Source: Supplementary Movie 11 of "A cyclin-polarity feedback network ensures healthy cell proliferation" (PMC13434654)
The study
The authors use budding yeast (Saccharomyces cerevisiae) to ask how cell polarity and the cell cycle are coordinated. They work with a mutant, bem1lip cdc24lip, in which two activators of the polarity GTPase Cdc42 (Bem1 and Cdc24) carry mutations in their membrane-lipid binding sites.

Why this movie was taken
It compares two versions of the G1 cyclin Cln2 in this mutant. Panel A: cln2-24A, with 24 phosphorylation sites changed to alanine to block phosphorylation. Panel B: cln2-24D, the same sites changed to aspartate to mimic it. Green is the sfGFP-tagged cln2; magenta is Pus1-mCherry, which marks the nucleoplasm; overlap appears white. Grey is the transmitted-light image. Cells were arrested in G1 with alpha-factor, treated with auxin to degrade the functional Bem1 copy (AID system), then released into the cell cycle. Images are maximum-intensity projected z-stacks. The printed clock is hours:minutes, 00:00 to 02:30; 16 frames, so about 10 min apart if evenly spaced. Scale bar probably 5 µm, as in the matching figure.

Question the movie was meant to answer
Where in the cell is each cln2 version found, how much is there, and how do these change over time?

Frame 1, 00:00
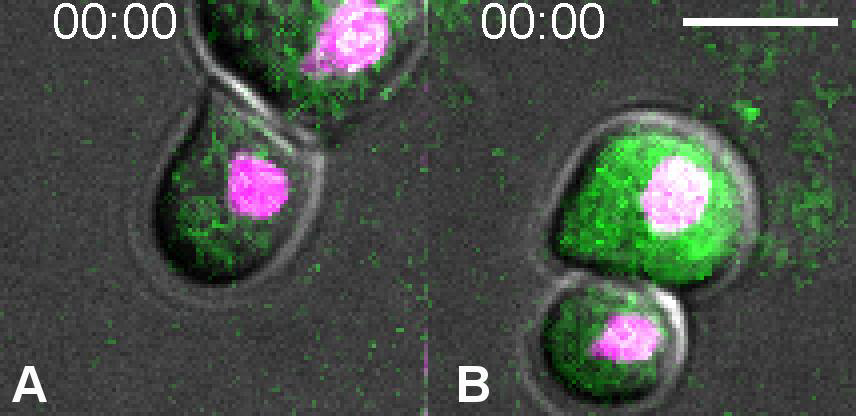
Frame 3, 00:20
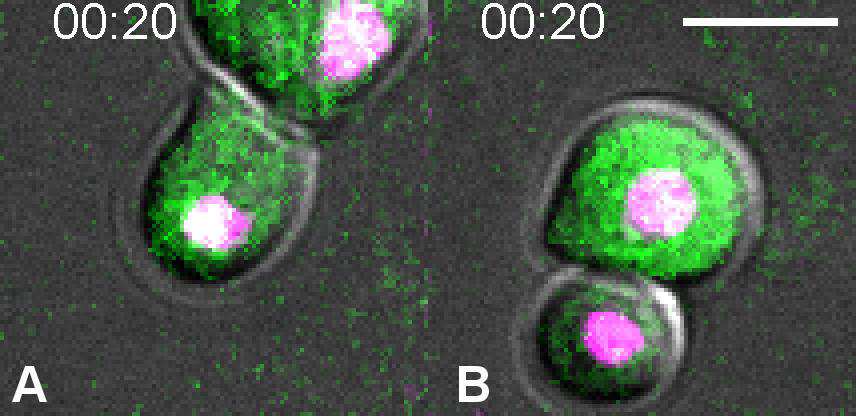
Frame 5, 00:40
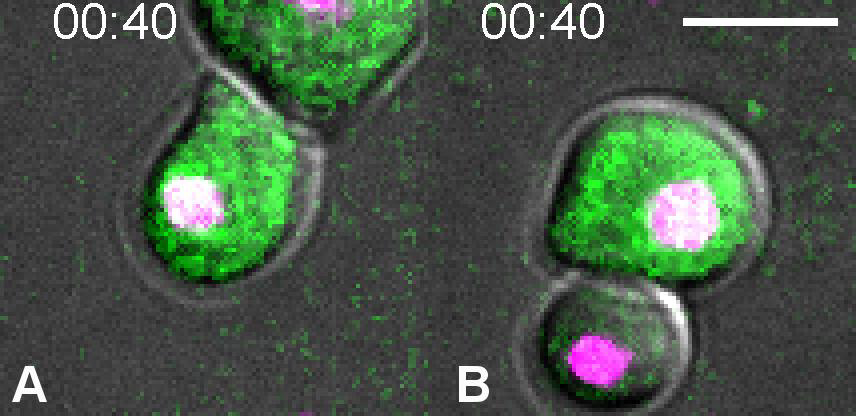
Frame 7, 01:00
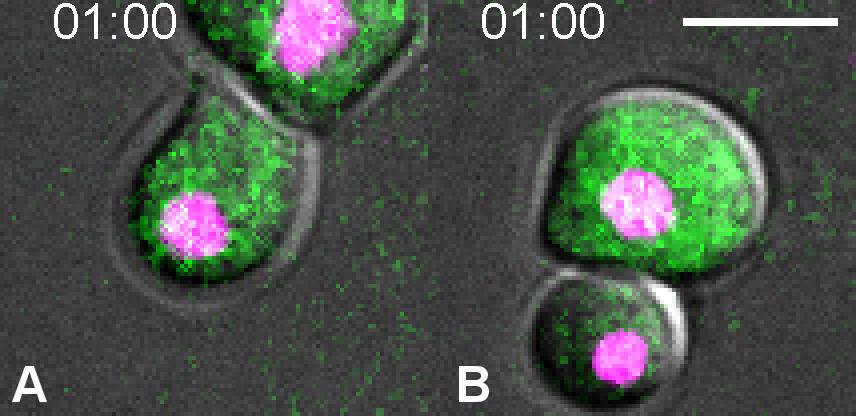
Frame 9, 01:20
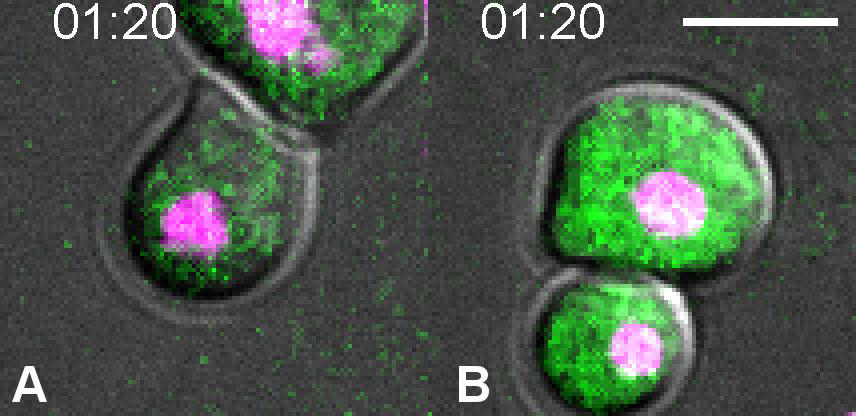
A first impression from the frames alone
Cln2-24D shifts gradually from even or slightly nuclear to cytoplasm-enriched, although its phosphomimetic charge is fixed. Seen: at 00:00 the signal over the nucleus is slightly above the cytoplasm; it then becomes comparable, and from about 01:50 the nucleus is a cyclin-poor disc while the cytoplasm continues to brighten. The substitutions cannot change with time, so constant charge at these sites cannot alone explain a changing ratio. Inference: import or nuclear anchoring may saturate as the pool grows, export or nuclear turnover may rise, or another modification or cell-cycle state may tune localisation. Projection usually hides a nuclear deficit, so the late one is probably real.

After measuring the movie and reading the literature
Phosphomimetic Cln2 slowly becomes scarcer in the nucleus
In one of two yeast cells filmed, a G1 cyclin locked in a phosphorylated-like form started evenly spread and, after more than an hour, became scarcer in the nucleus as the cytoplasm filled up; the source paper already plots this decline as an average of 50 cells.

No test of cause was possible here: that needs unclipped single-plane values per cell, titrated expression, or blocked transport. What follows is an observation, with ranked guesses.

The G1 cyclin Cln2 drives polarity from the cytoplasm, so where it sits matters. In the lipid-binding mutant of Bem1 and Cdc24, cells that cannot polarise build up cytoplasmic Cln2. Panel B holds two cells carrying the phosphomimetic cln2-24D. In the large one, the nuclear/cytoplasmic ratio averages 1.07 over the first hour and 0.75 from 01:50 onward, with 5 of 5 late frames below 1. In 6 of 16 frames the nucleus is darker than equal discs elsewhere in the same cytoplasm. The change is not steady: there is no trend in the first hour, then a fall as the cytoplasm brightens again. The initial nuclear excess is within cytoplasmic patchiness. In the small cell the ratio falls from 1.57 to 1.10 and never shows depletion when bright. So depletion is seen in 1 of 2 cells.

Late clipping of the cytoplasm makes the deficit look smaller, not larger. A cell with an export signal on Cln2-24A is nucleus-poor throughout, and unmutated Cln2 in a severe mutant stays near even. One result cautions: in dim cln2-24A the same measure also drifts below 1, so low-signal ratios should not be trusted. No other movie opened has 24D.

The source paper already contains this. Fig. 5c shows the same cell with its dark nuclear disc. Fig. 5f plots the ratio in single planes for 50 24D cells, falling by my reading from 1.36 to 0.97. The text calls it partial exclusion from the nucleus, evident from quantification. Supplementary Figs 11-13 give related ratios without 24D.

Not discussed, in what I read, is how the ratio changes when the substitutions cannot. A nuclear ceiling is one guess, about 30%: it fits the large cell even after controlling for time (-0.65), but the small cell gives the opposite sign (+0.31), and unmutated Cln2 at a similar mean level plateaus near 1.1. Transport that changes with time or cell state is equally likely. Nuclear turnover, and baseline error for the early fall, remain open. The nearest paper is the source itself; only the untested question is left. I score it low: real, in one cell here, and plotted by the authors.

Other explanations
1. Time- or state-dependent transport through something other than the 24 mutated sites (another modification, partner, export or cell-cycle stage), about 30%, untested. For: in the small 24D cell the ratio follows time (-0.61 given level) rather than level; mean 24D and Cln2 diverge from about 90 min; cln2-4T3S in the polarity mutant falls from about 2.7 to 2.0 while its pool shrinks after shut-off. Against: in the large cell time explains less than level (-0.31); 4T3S keeps most of the 24 sites, so it does not show an independent route.
2. Rising nuclear turnover, about 15%, untested. For: Cdc4-dependent degradation of Cln2 is thought to occur in the nucleus (PMC5221467). Against: half-lives of 24A, 24D and WT are similar in BEM1 cells.
3. Baseline or optical effects, about 25% as the main cause of the EARLY fall only. For: the early fall in Fig. 5f is at very low signal and occurs more weakly for unmutated Cln2; my own measure drifts below 1 in dim 24A. Against for the late deficit: it occurs at high signal, in single planes in Fig. 5f, and clipping works the other way. A thickening cell should fill in a dip in a projection (inference).

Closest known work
Nearest: PMC13434654 (source, opened): same cell, same quantity in single planes, same direction, n = 50. Left as new: only the question of how the ratio can change with fixed substitutions, which is an untested remark rather than a result.
PMC5221467 (opened, passages): Cln2 N-terminal import sequences, a nuclear export signal, and localisation-dependent stability; no phosphomimetic or time course of the ratio in what I read.
PMC3405998 (opened, passages): Cln2 predominantly cytoplasmic and Grr1-targeted; no ratio dynamics in what I read.
PMC2219999 (abstract opening only): Fus3 nuclear level depends on tethers; different protein.
The source's references 62 and 63 on phosphorylation and Cln2 partitioning were not opened.

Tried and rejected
Clipping as cause: rejected. Random dark patch: rejected for frames 10 and 12-16. Green hidden by saturated magenta: rejected, the same method finds nuclear ratios of 1.25-1.7 in 24A at its peak and up to 2.7 in WT. A growing pool always lowering the measured ratio: rejected as a general artefact by the NES cell and 10C. Level rather than time as the driver: tested by partial rank correlation; supported in the large cell (-0.65) and contradicted in the small one (+0.31). First NES run had bad masks in frames 1 and 5 and was redone. Movies 10B, 13 and 14 gave no output at first and were measured; 14A and 14B are unusable because clipped. Literature searches gave no Cln2 saturation case.

